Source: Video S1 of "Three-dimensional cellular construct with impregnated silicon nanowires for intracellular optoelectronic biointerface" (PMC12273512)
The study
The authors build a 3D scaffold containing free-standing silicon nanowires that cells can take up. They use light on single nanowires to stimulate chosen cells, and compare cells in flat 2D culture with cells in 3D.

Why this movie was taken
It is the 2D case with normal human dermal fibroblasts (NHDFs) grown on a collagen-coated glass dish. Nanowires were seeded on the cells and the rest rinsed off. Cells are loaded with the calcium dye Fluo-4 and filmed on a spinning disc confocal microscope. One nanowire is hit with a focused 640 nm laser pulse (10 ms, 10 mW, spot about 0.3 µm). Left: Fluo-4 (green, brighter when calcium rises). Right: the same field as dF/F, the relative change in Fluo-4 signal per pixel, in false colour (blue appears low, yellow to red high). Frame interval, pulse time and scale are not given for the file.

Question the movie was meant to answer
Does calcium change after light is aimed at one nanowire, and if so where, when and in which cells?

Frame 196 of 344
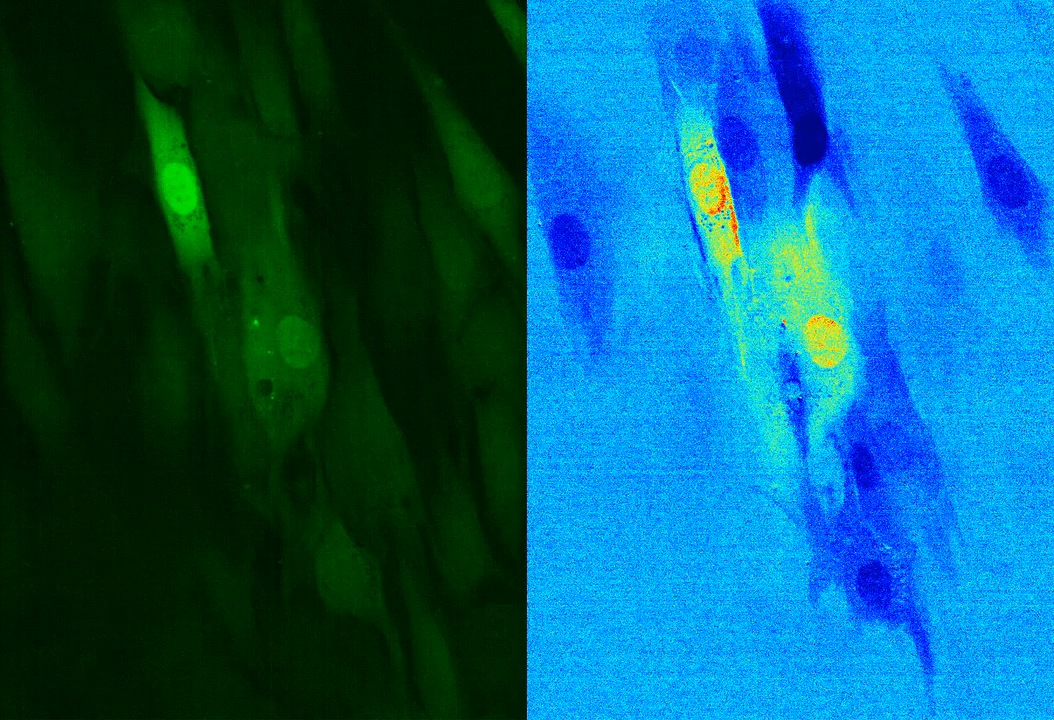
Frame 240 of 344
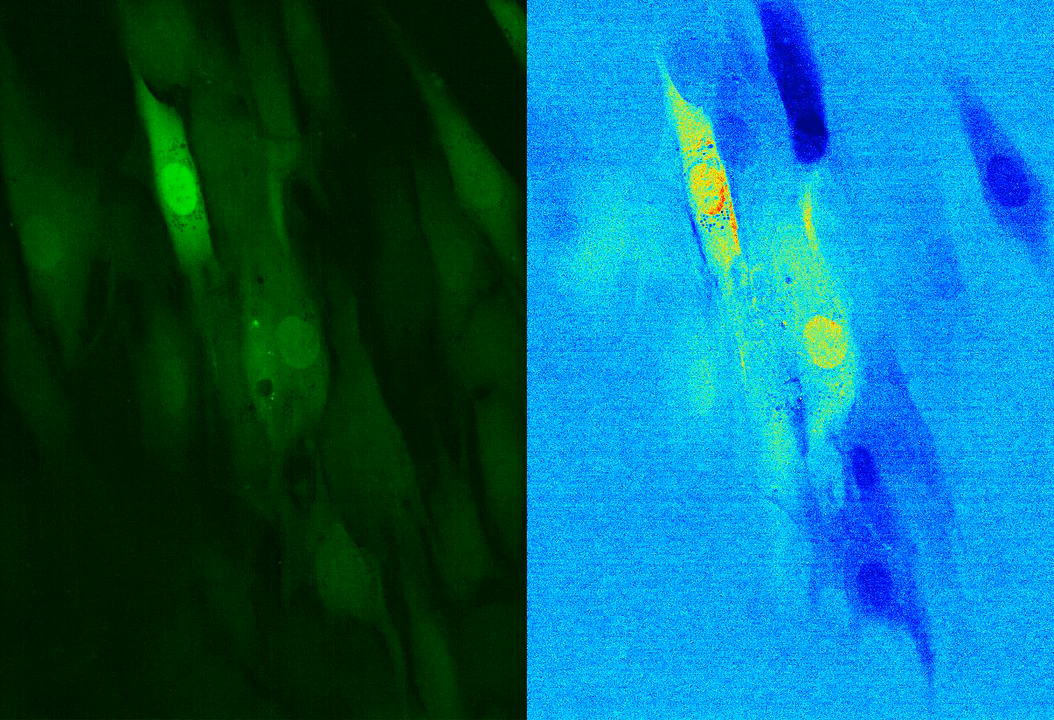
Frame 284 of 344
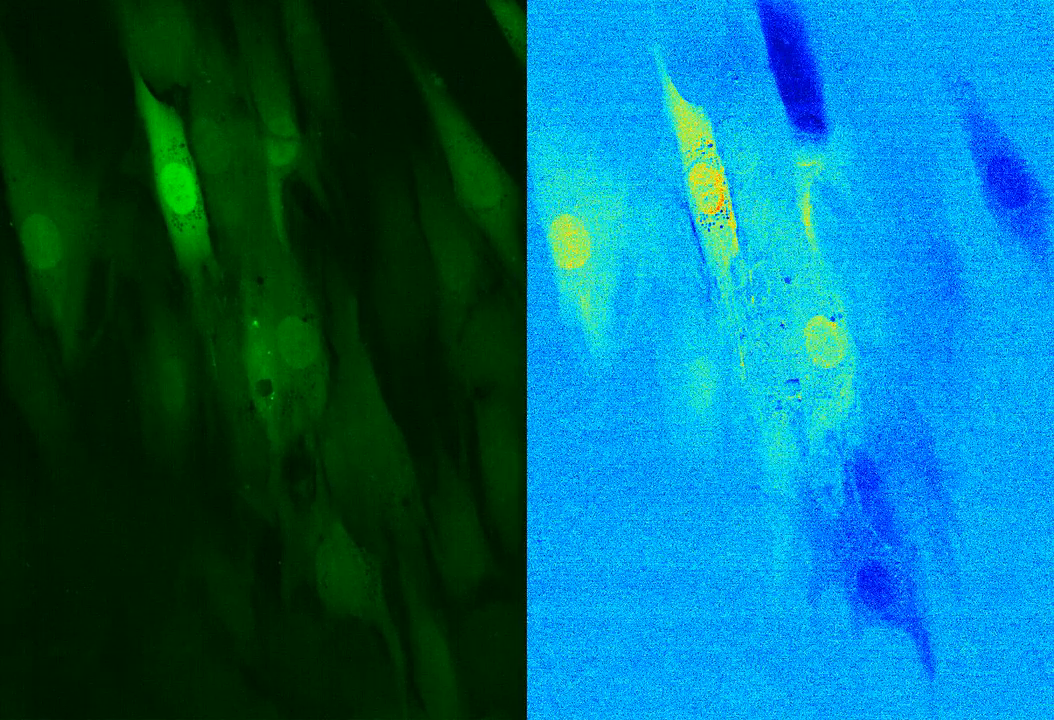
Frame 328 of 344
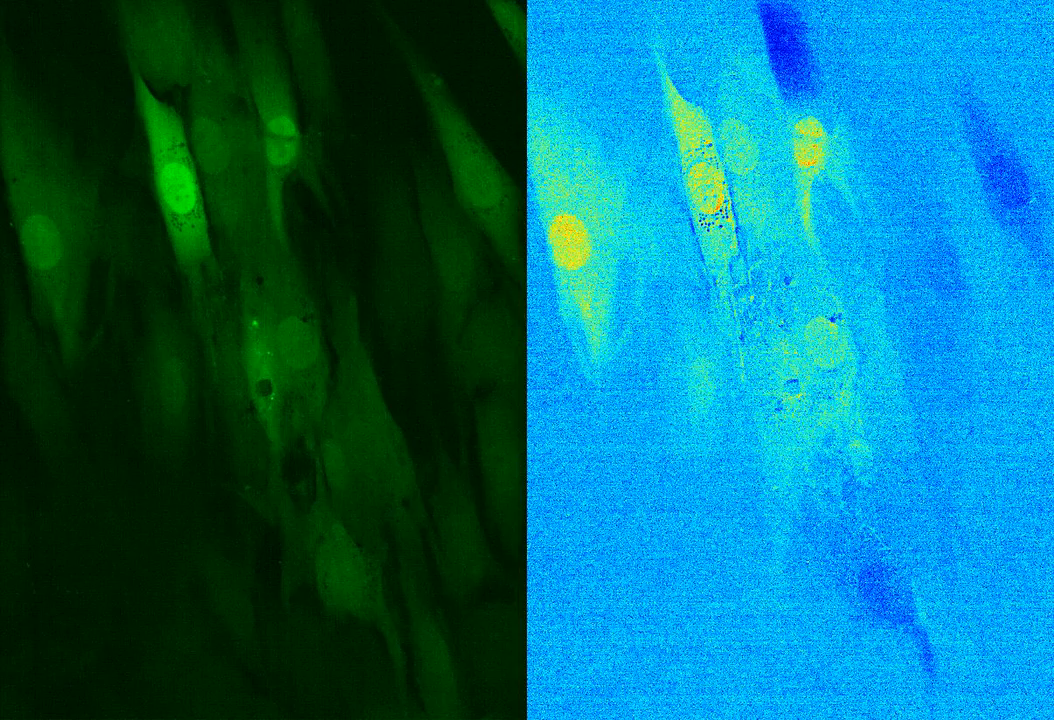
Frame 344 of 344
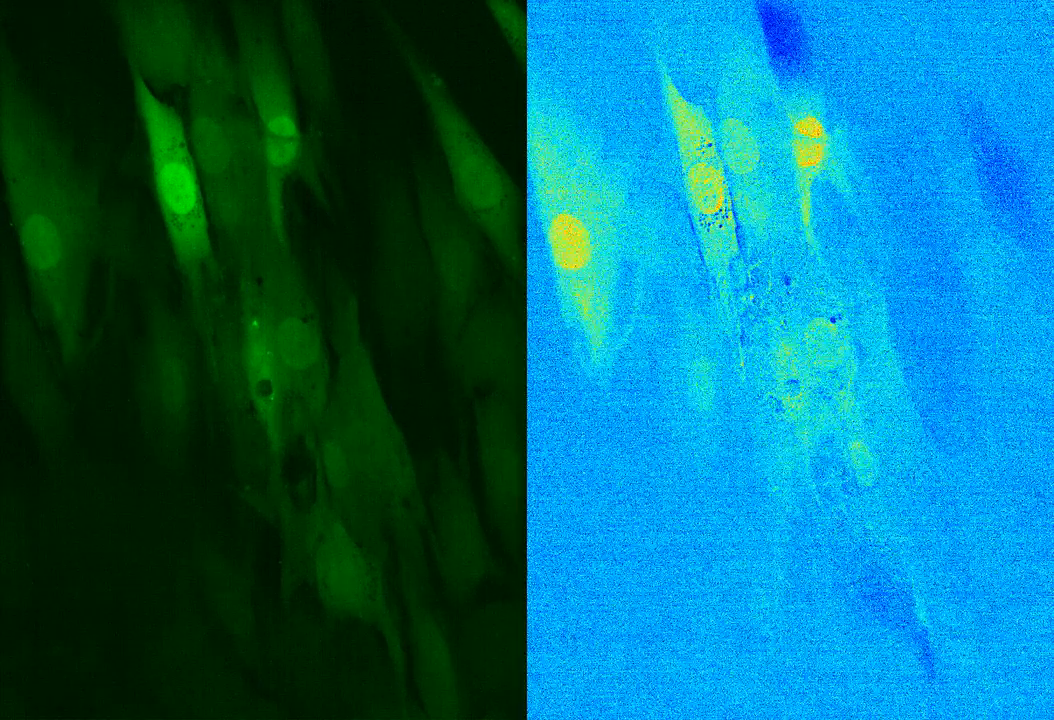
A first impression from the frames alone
A moving band crosses to the left, then a stronger and lasting response appears in the farthest left cell. A faint raised band moves away from the slender cell during frames 216-255, and the region behind it falls back toward neutral. The outer left cell then brightens within its own outline, nucleus most strongly, and stays high to the end. The notes measure a larger nuclear gain there than in the nearer left cell. Passive spread should weaken with distance, so this suggests local amplification or relay. A travelling rise with recovery behind it also differs from the long plateau in the first pair. Cell thickness and focus could affect the comparison.

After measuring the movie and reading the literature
Calcium front stays raised; no band crosses left
In this one movie, calcium in the far-left fibroblast rises about four seconds after the first cell through a front that leaves calcium raised behind it, and the paper already plots this cell, including a later decline that the clip cuts off.

Mechanism comes first, because it is untested: the file has no blocker, store depletion, ratio dye or membrane marker, so relay, gap-junction spread and ATP cannot be separated. The evidence is one pulse in one movie.

The reader described a pale band that leaves the slender cell, moves left and recovers behind, then a stronger, lasting response in the farthest left cell.

The late response is seen. The outer-left nucleus reaches half-rise at frame 236 and stays near peak. A leftward front is also seen in 17 of 17 rows, at 16-21 um/s in the upper part.

The recovering rear is not seen. None of 144 points between the two cells lost over 20% of its rise (median 3%). The colour panel agrees, 0 of 142. At the stimulus site the same measure found recovery in 36 of 36 points. This meets the reader's own refutation condition of no recovering rear. Against my reading, the lower-left cell declines by about 10%. The impression of a band probably comes from colour contrast as the cell ahead overtakes the zone between (inference).

The stronger far response is not established. Among seven nuclei the outer one ranks third or fourth at every background tried. It loses to the slender nucleus at two offsets and wins at three, including the cell-free level. It does exceed two nearer nuclei at every offset, which fits local release. But gain tends to fall with distance (rho -0.57 to -0.75), as passive spread would give, and the farthest nucleus is weakest. Dye load, thickness and focus are not controlled.

'Lasting' reflects where the clip stops. Figure 5A is this field rotated, with its red region on the outer-left nucleus. The red trace in Figure 5B peaks near 11-12 s, slightly below the stimulated region, and falls to about 0.05 by 22 s. Dips shared by trace and movie put the last frame near 11.5 s. The paper's heat map gives this cell earlier arrival than my half-rise times; a low threshold catching the slow ramp could explain it.

None of four other movies repeats it. In mmc5 the later regions rise half as much as the stimulated one; mmc3, mmc4 and mmc6 were judged mainly by eye.

The best account is delayed spread between fibroblasts, as the authors state. Carbenoxolone confined the response in cardiac co-culture, not here. Astrocyte waves of similar speed, with drug tests, are published. What is left as new is a front speed and a gain ranking in one cell: minor, and open to focus and dye effects.

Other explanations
1) Local release or relay in the outer cell. For: sustained ~16-21 um/s front, sigmoid rise, gain above two nearer nuclei. Against as a demonstrated claim: outer is third or fourth of 7, gain tends to fall with distance, ranking against slender flips with offset, and the route is not shown to run through the slender cell. Plausible 0.5 as a contributor; untested here.
2) Extracellular ATP. For: nothing direct. Untested. About 0.25 as a contributor.
3) Passive diffusion alone. For: gain (rho -0.57 to -0.75) and delay (rho 0.68, p 0.09) both trend with distance, 7 nuclei. Against: outer exceeds two nearer nuclei, though dye and focus could do that. About 0.2.
4) Stray light from bright neighbours: may explain part of the slow ramp after frame 125 (inference), not the later front. As sole cause 0.03.
5) Drift or focus: shift <=0.3 px; 0.02.
Contributors 1 and 2 can overlap.

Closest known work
PMC12273512 (source, opened): same cell and recording, rise and decline plotted. Left over: the front speed inside this cell and the gain ranking, neither described in the passages read. PMC5640625 (opened, passages): mechanically triggered astrocyte waves, persistent near and transient far, 22.6 and 9.3 um/s; distal reporter-cell response size did not correlate with distance. Same kind of spread and speed range; differs in cell, trigger and in having drug tests. PMC12243451 (opened, passages): tested regenerative IP3-evoked spread between endothelial cells. PMC2928752 (not opened, abstract only): model of IP3 spread through gap junctions.

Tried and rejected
Recovering rear: kymographs, recovery maps, grid counts with and without ramp removal, raw and display; all negative in the left gap, positive at the stimulus site. Gain ranking: five offsets, seven nuclei. Jet inversion is approximate (residual 14-17 RGB units), so raw green is primary. A check dF/F rejected for a contaminated baseline. My first draft said gain does not fall steadily with distance; over seven nuclei it does tend to fall. Searches for fibroblast laser waves and nanowire waves gave no closer open paper.

